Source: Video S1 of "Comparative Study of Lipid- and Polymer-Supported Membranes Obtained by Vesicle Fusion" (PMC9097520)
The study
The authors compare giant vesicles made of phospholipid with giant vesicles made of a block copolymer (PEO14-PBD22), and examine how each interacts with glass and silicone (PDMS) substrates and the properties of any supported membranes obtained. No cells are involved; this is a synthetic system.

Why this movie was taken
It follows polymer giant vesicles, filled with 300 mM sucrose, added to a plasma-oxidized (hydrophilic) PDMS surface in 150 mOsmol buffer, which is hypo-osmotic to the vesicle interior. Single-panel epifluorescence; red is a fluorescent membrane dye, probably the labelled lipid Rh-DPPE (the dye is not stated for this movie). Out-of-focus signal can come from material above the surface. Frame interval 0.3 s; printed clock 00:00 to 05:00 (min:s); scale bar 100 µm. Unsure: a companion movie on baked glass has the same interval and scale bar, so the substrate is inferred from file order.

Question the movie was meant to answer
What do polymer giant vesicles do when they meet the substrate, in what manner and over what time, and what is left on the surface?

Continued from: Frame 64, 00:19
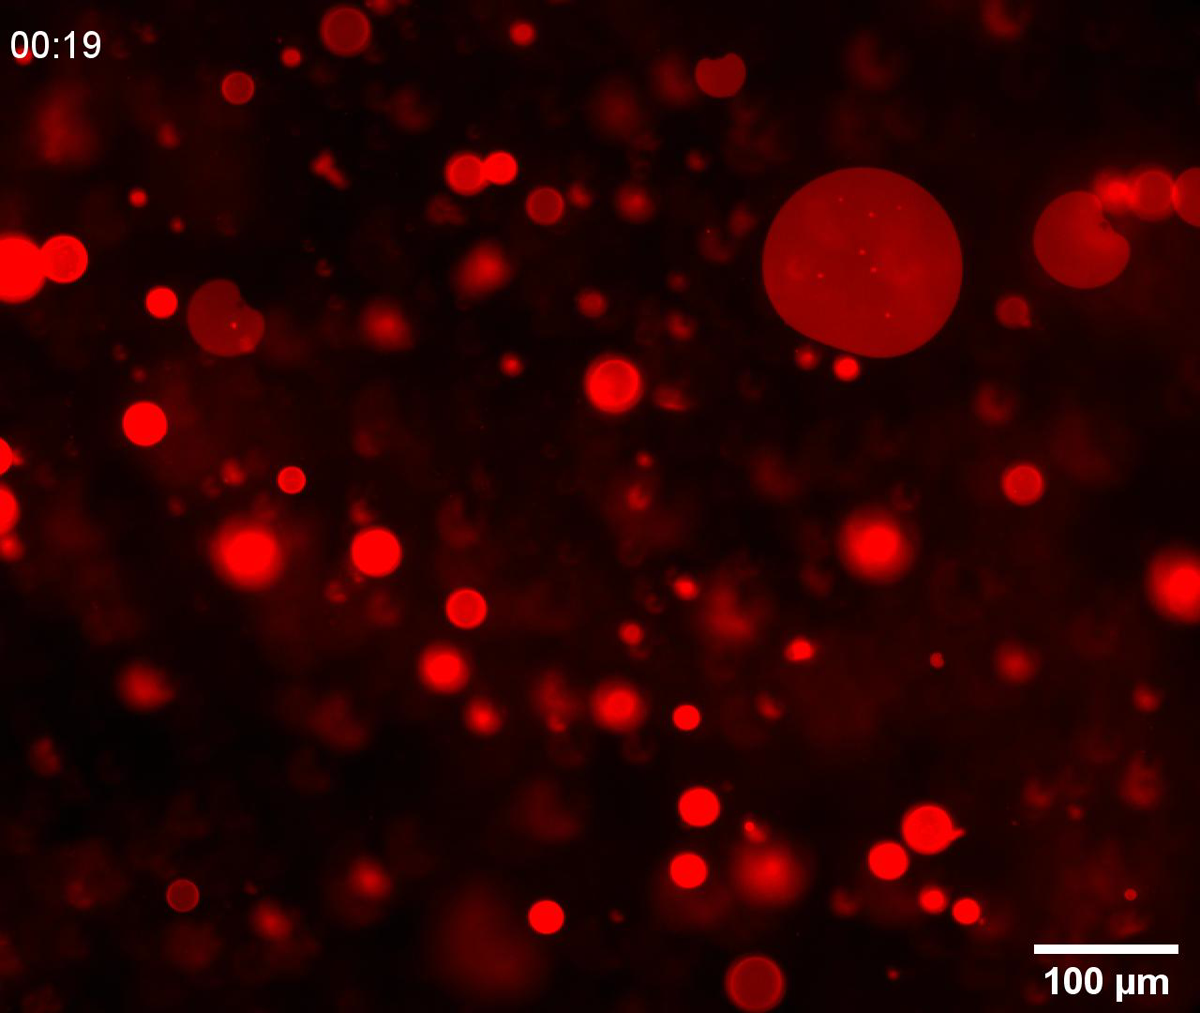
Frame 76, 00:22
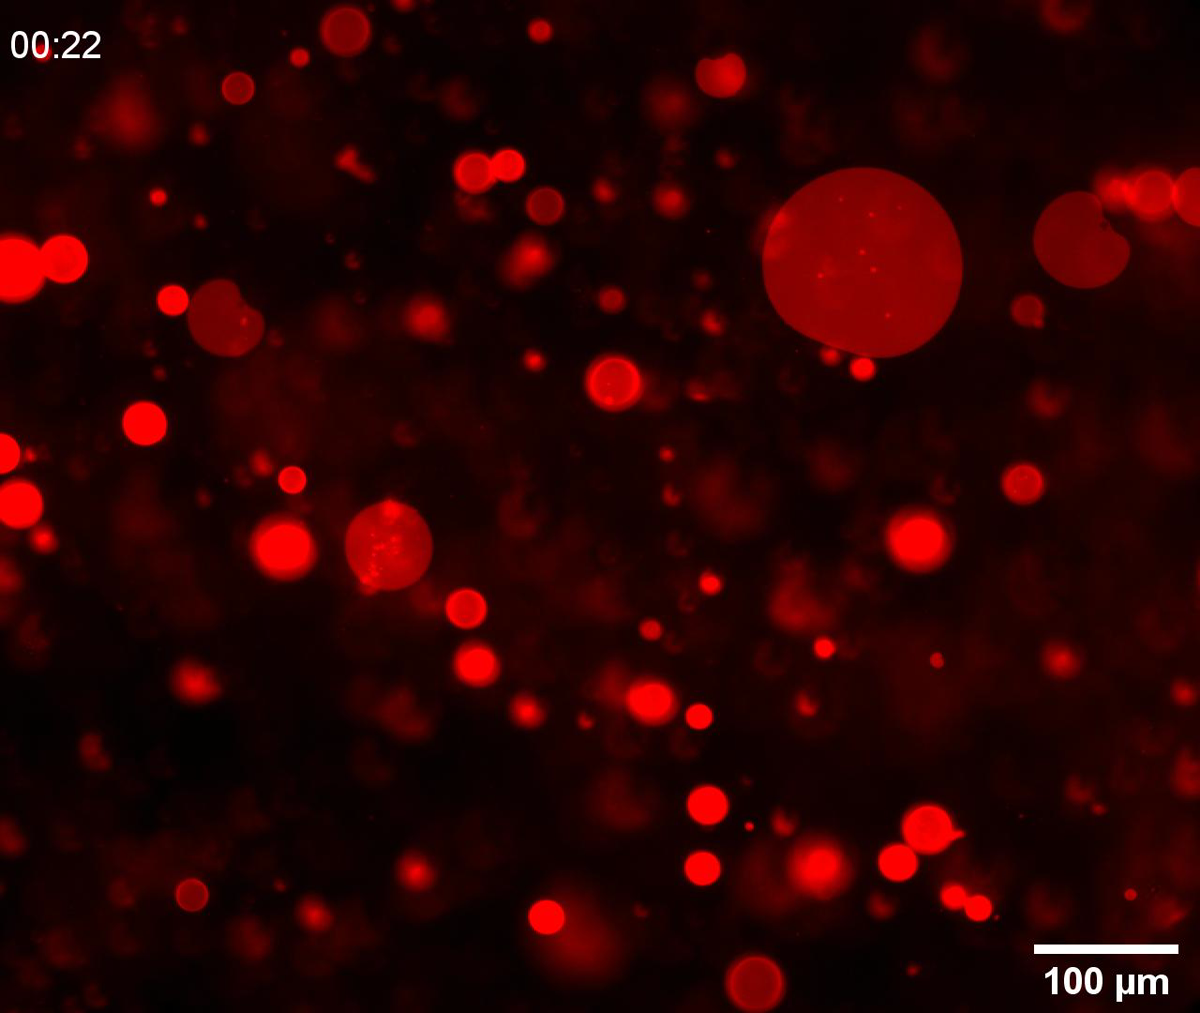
A third polymer vesicle bursts, this time leaving a nearly round patch. The vesicle, left of mid-field and about 35 µm wide, is still creeping 2–3 µm in the first part of the interval. Within the next half-second or so it becomes a flat sheet about 60 µm wide, so a long period of complete rest is not required before rupture.

The sheet has no obvious notch and surrounds the old footprint, suggesting a more symmetric opening than before, perhaps a pore near the top. In lipid vesicles, such openings give circular patches. For one moment a brighter disc with exactly the old vesicle's outline lies inside the full-sized sheet. This is best read as before and after caught in a single exposure, not as an inner membrane; with no intermediate outline visible, the opening and spreading must take only a fraction of that exposure. Bright specks then lie over the sheet, and at least some drift, so they may be membrane fragments, small vesicles once held inside, or passing material. The sheet has about three-quarters of the area of one unrolled sphere, much like the earlier rupture.

The lower-edge vesicle stays intact after about 17 seconds, and the older notches persist.

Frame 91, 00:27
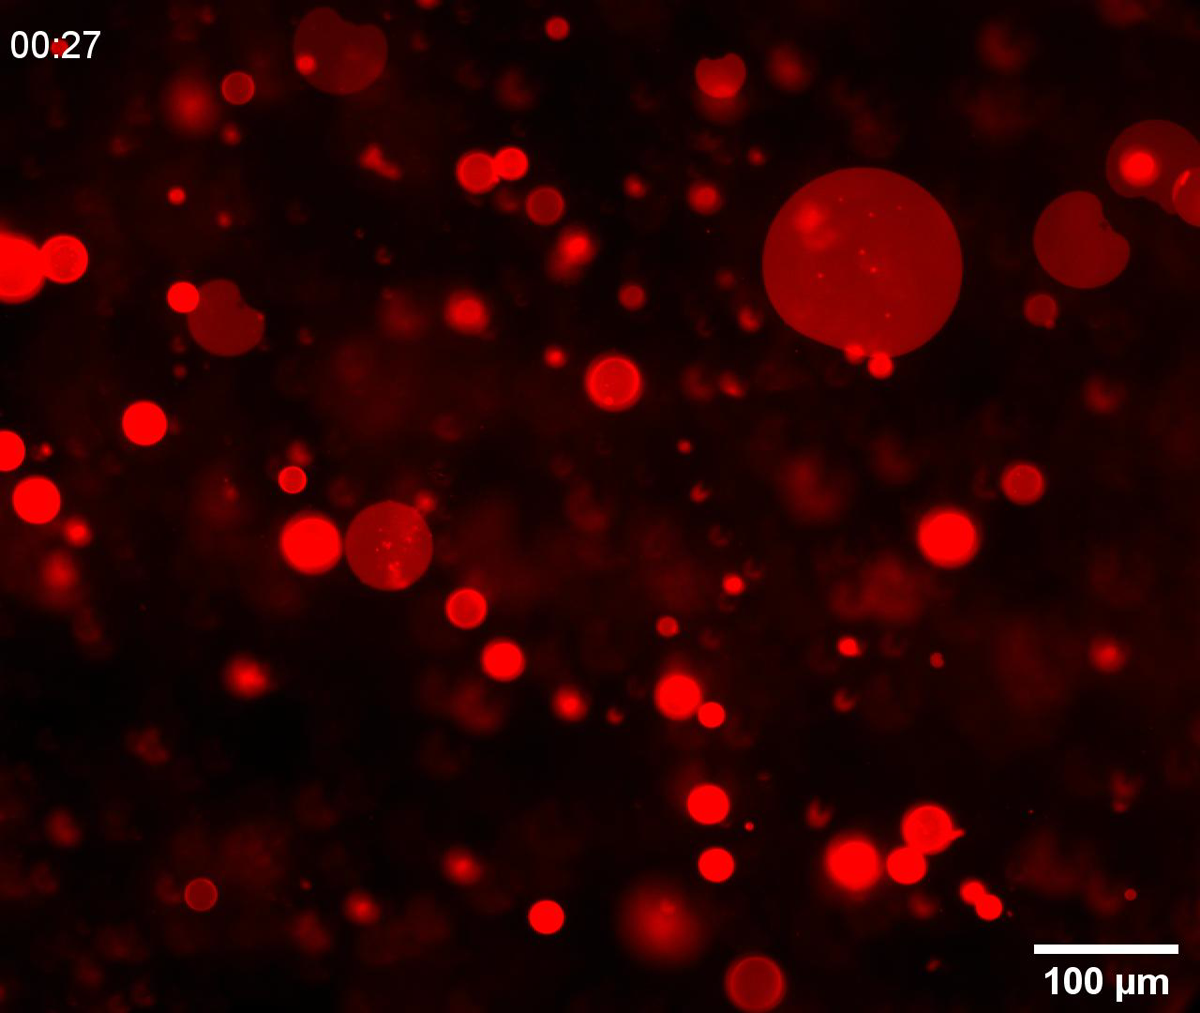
Two more vesicles burst about halfway through, within the same 0.6 s or so. They lie nearly 600 µm apart with intact vesicles between them, so the timing is probably chance. The top-edge vesicle, arrested since about 00:07, waited some 18 s before turning from about 36 µm wide into a notched patch about 65 µm across. The notch again falls on its old footprint and the patch extends away, supporting an off-centre pore. At upper right, the vesicle beside the first patch, which glided on until about 00:17, leaves a sheet about 67 µm wide. A trailing vesicle moves across this sheet without merging. Its right-hand partner dims and shows a bright streak, but the field edge hides its fate.

Long-adhered vesicles can therefore still fail, although the lower-edge one survives after 22 s. Some bright material on the round patch drifts with the flow and one spot leaves it, so these specks are not firmly trapped, whereas the large sheet's fixed dots are.

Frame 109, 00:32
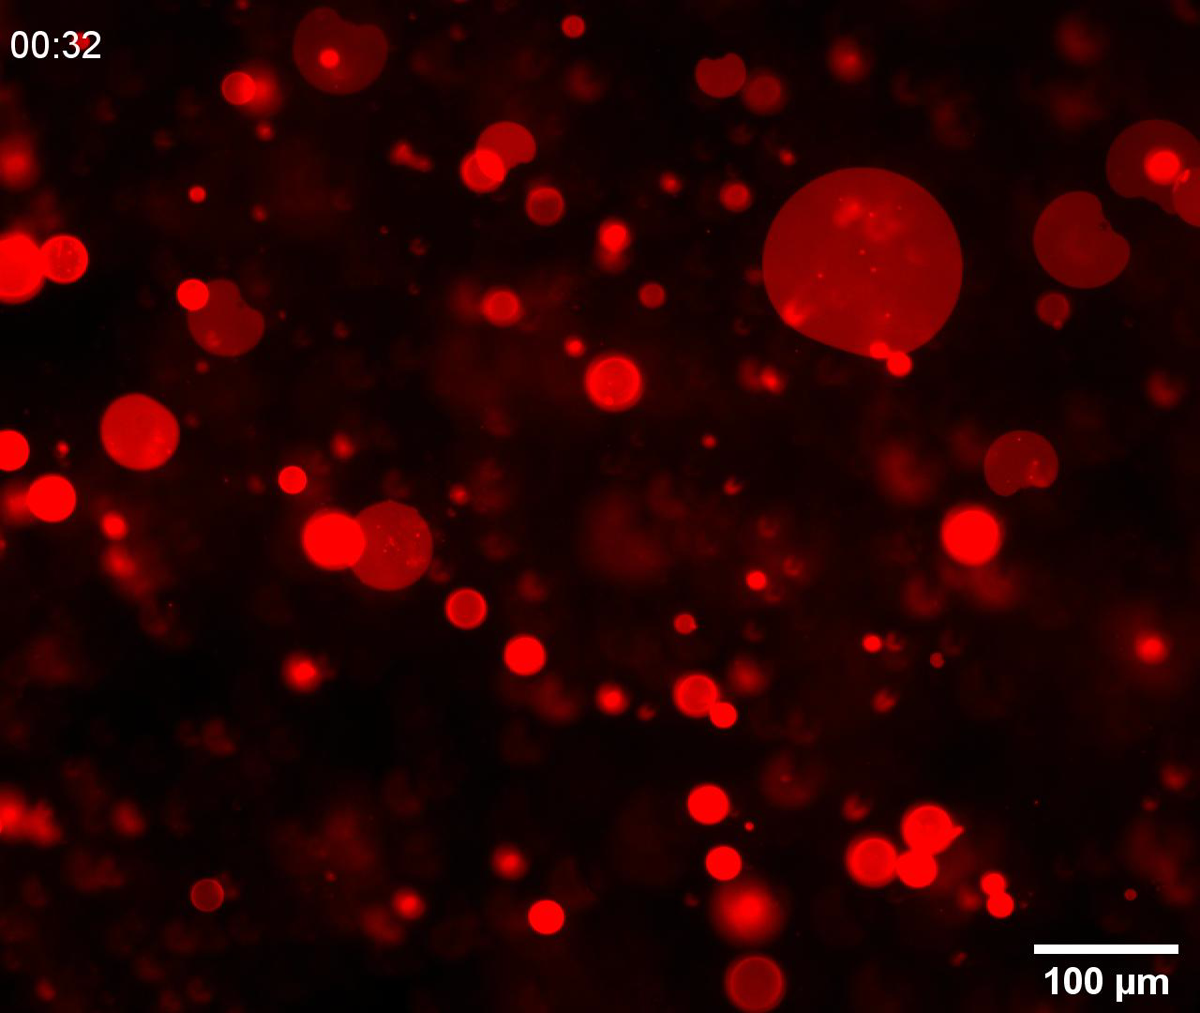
Polymer vesicles keep turning into supported membrane, with three bursting in about five seconds. Two go within the same second near 00:28. The smaller member of the upper pair spreads from about 23 to 41 µm wide, while its partner stays intact against the new sheet. At right, another grows from about 29 to 50 µm and leaves a notch over its old footprint, again suggesting an off-centre pore.

The third, near the left edge, has not moved since at least 00:18, then bursts in the last second into a nearly round sheet about 54 µm wide. It is brighter than older patches, possibly because it is still settling, was multilayered, or holds trapped membrane.

Contact alone does not trigger fusion: a gliding vesicle moves about 15 µm, partly over the round patch, and another reaches the lower-right pair, yet all stay distinct. Hydrated PEO brushes probably keep these membranes apart. The long-adhered vesicles near mid-field and at the lower edge remain whole, so waiting times still vary widely.

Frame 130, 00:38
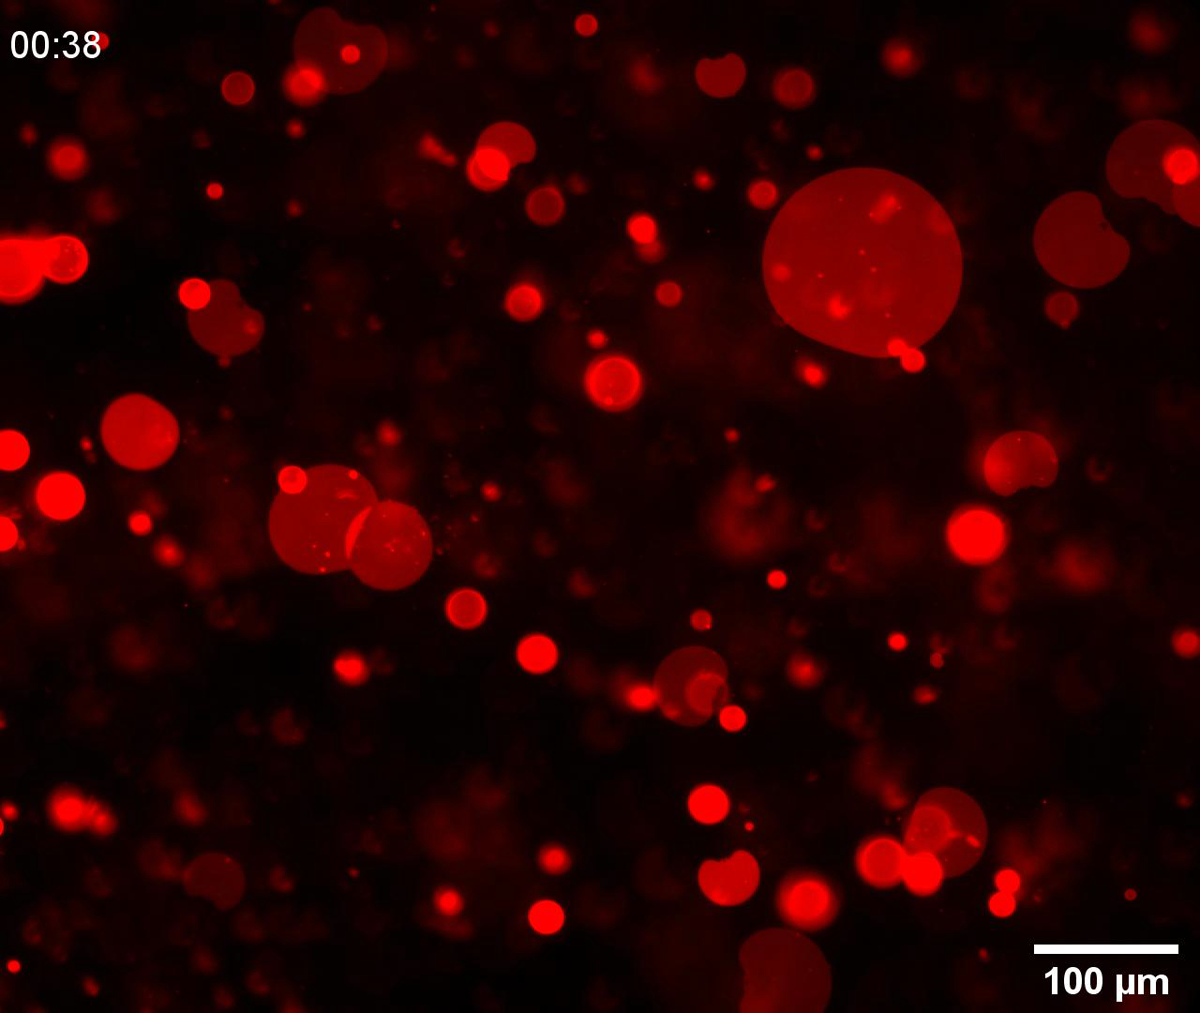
The system speeds up: six polymer vesicles become supported sheets within about six seconds. Near 00:34, the vesicle leaning on the round patch spreads from about 43 to 75 µm. A bright crescent persists where the sheets meet, probably overlapping or piled-up membrane that has not merged.

Around 00:36, the lower-edge vesicle finally fails about 31 s after arrest, spreading to about 63 µm, while a small vesicle just above it leaves a heart-shaped patch. Both notches fall on old footprints, again suggesting off-centre pores. The dim lower-left vesicle bursts next. Around 00:38, two others burst. For a moment each shows its old rounded outline superimposed on the finished sheet, the before and after of one exposure, so the whole collapse again takes only a fraction of a second.

The dim vesicle leaves a dim patch, whereas the left-edge sheet stays bright after nearly six seconds. Slow settling is therefore a weaker explanation; different layer number or dye content is more likely. The mid-field vesicle captured at about 00:07 remains intact after about 30 s.

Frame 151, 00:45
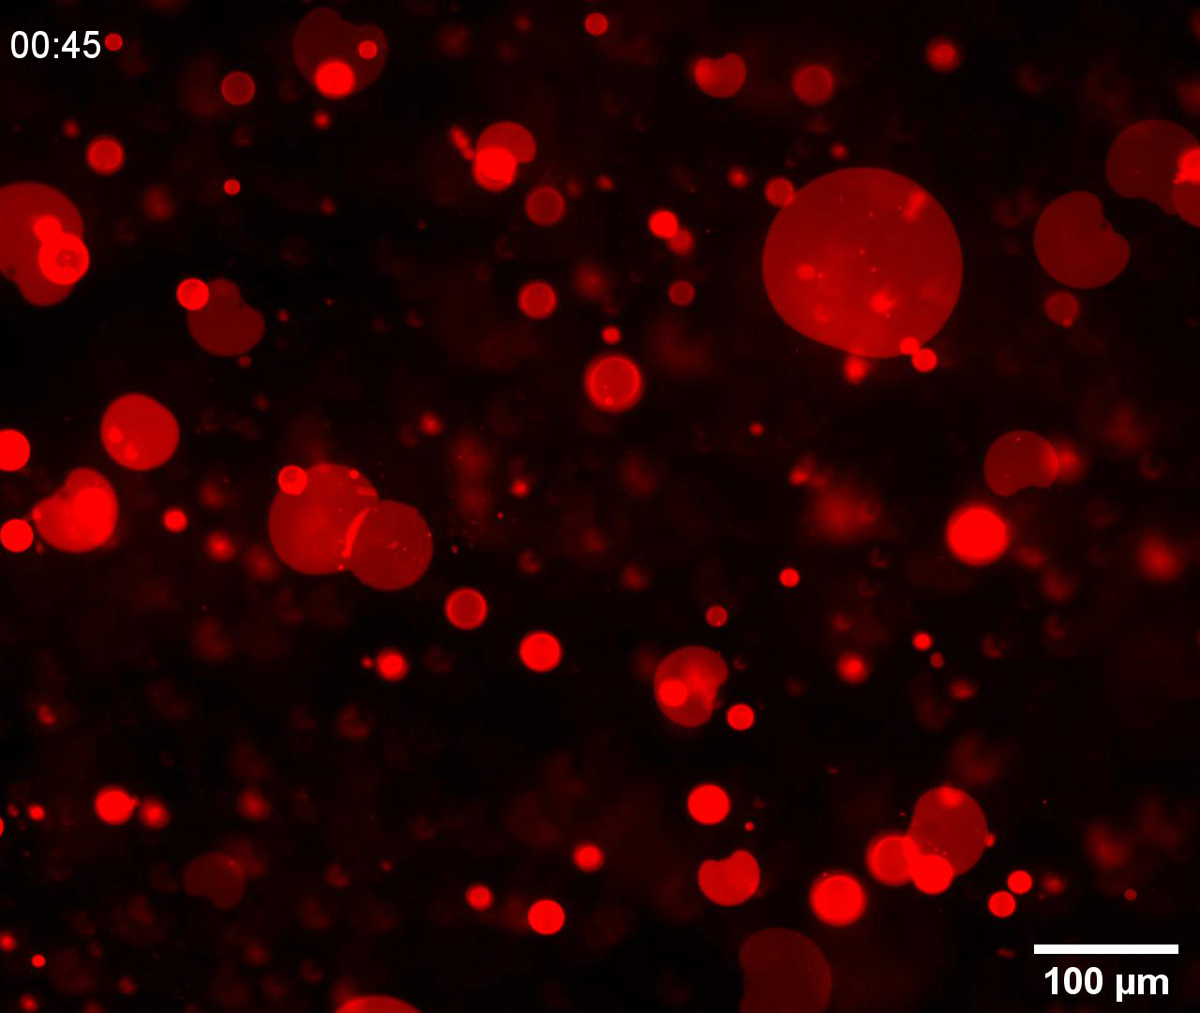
Polymer vesicles keep rupturing on the PDMS, with three new sheets in about seven seconds, so the burst of six has eased. Near 00:39 a bright vesicle at the left, about 35 µm wide, becomes a sheet about 57 µm wide, notched on the side of its old footprint. A rounded bright body nearly 30 µm wide appears over the new sheet, overlapping the old footprint. Unlike the momentary outlines seen at other ruptures, it is displaced and smaller from the start, lasts for seconds, and slides about 15 µm with the flow. It is probably a smaller vesicle that was nested inside and has been released intact, though one hidden above or behind cannot be ruled out.

The two patches formed at 00:38 show no such body: only flat, notched membrane remains, with a few blurred vesicles passing over.

In the last second, the large vesicle at the left edge opens into a sheet about 85 µm tall, while its rimmed neighbour stays intact against it. Another sheet enters at the bottom edge, probably from a vesicle just outside view. The mid-field vesicle captured early still survives after about 37 s, and the older left-edge sheet remains bright, again arguing against slow settling.

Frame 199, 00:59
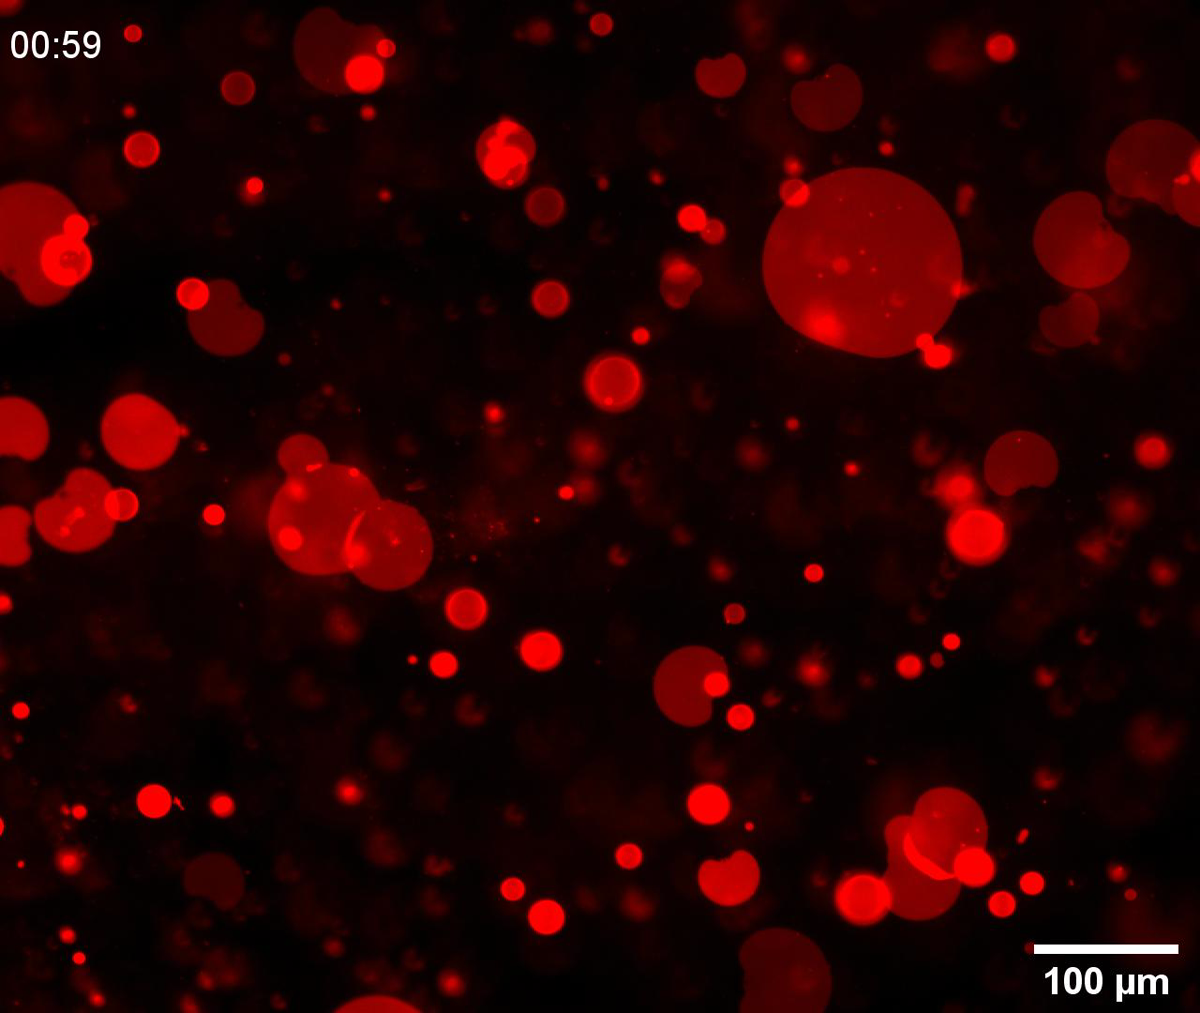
The surface keeps converting vesicles at a steady pace, with at least six new sheets in about 14 seconds. A small vesicle on the round sheet's margin bursts by 00:47, its membrane spreading onto bare PDMS. The vesicle at the lower-right sheet follows by 00:49, filling the free surface beside it and leaving a bright crescent at the junction. It stays thick over ten seconds, so this second crescent supports overlapped or piled-up membrane that does not readily merge.

By about 00:52 two upper-right vesicles, one of them above the large sheet, leave notched patches roughly 50 and 42 µm wide. Two at the left edge flatten later, at about 00:55 and 00:59. The upper pair becomes irregularly bright, but drifting material hides whether the second member burst.

The body released in the left patch drifts to the patch margin as a round vesicle with a rim, supporting its reading as a nested or independent vesicle. The mid-field vesicle captured early remains intact after about 51 s, so stable adhesion can long precede rupture.

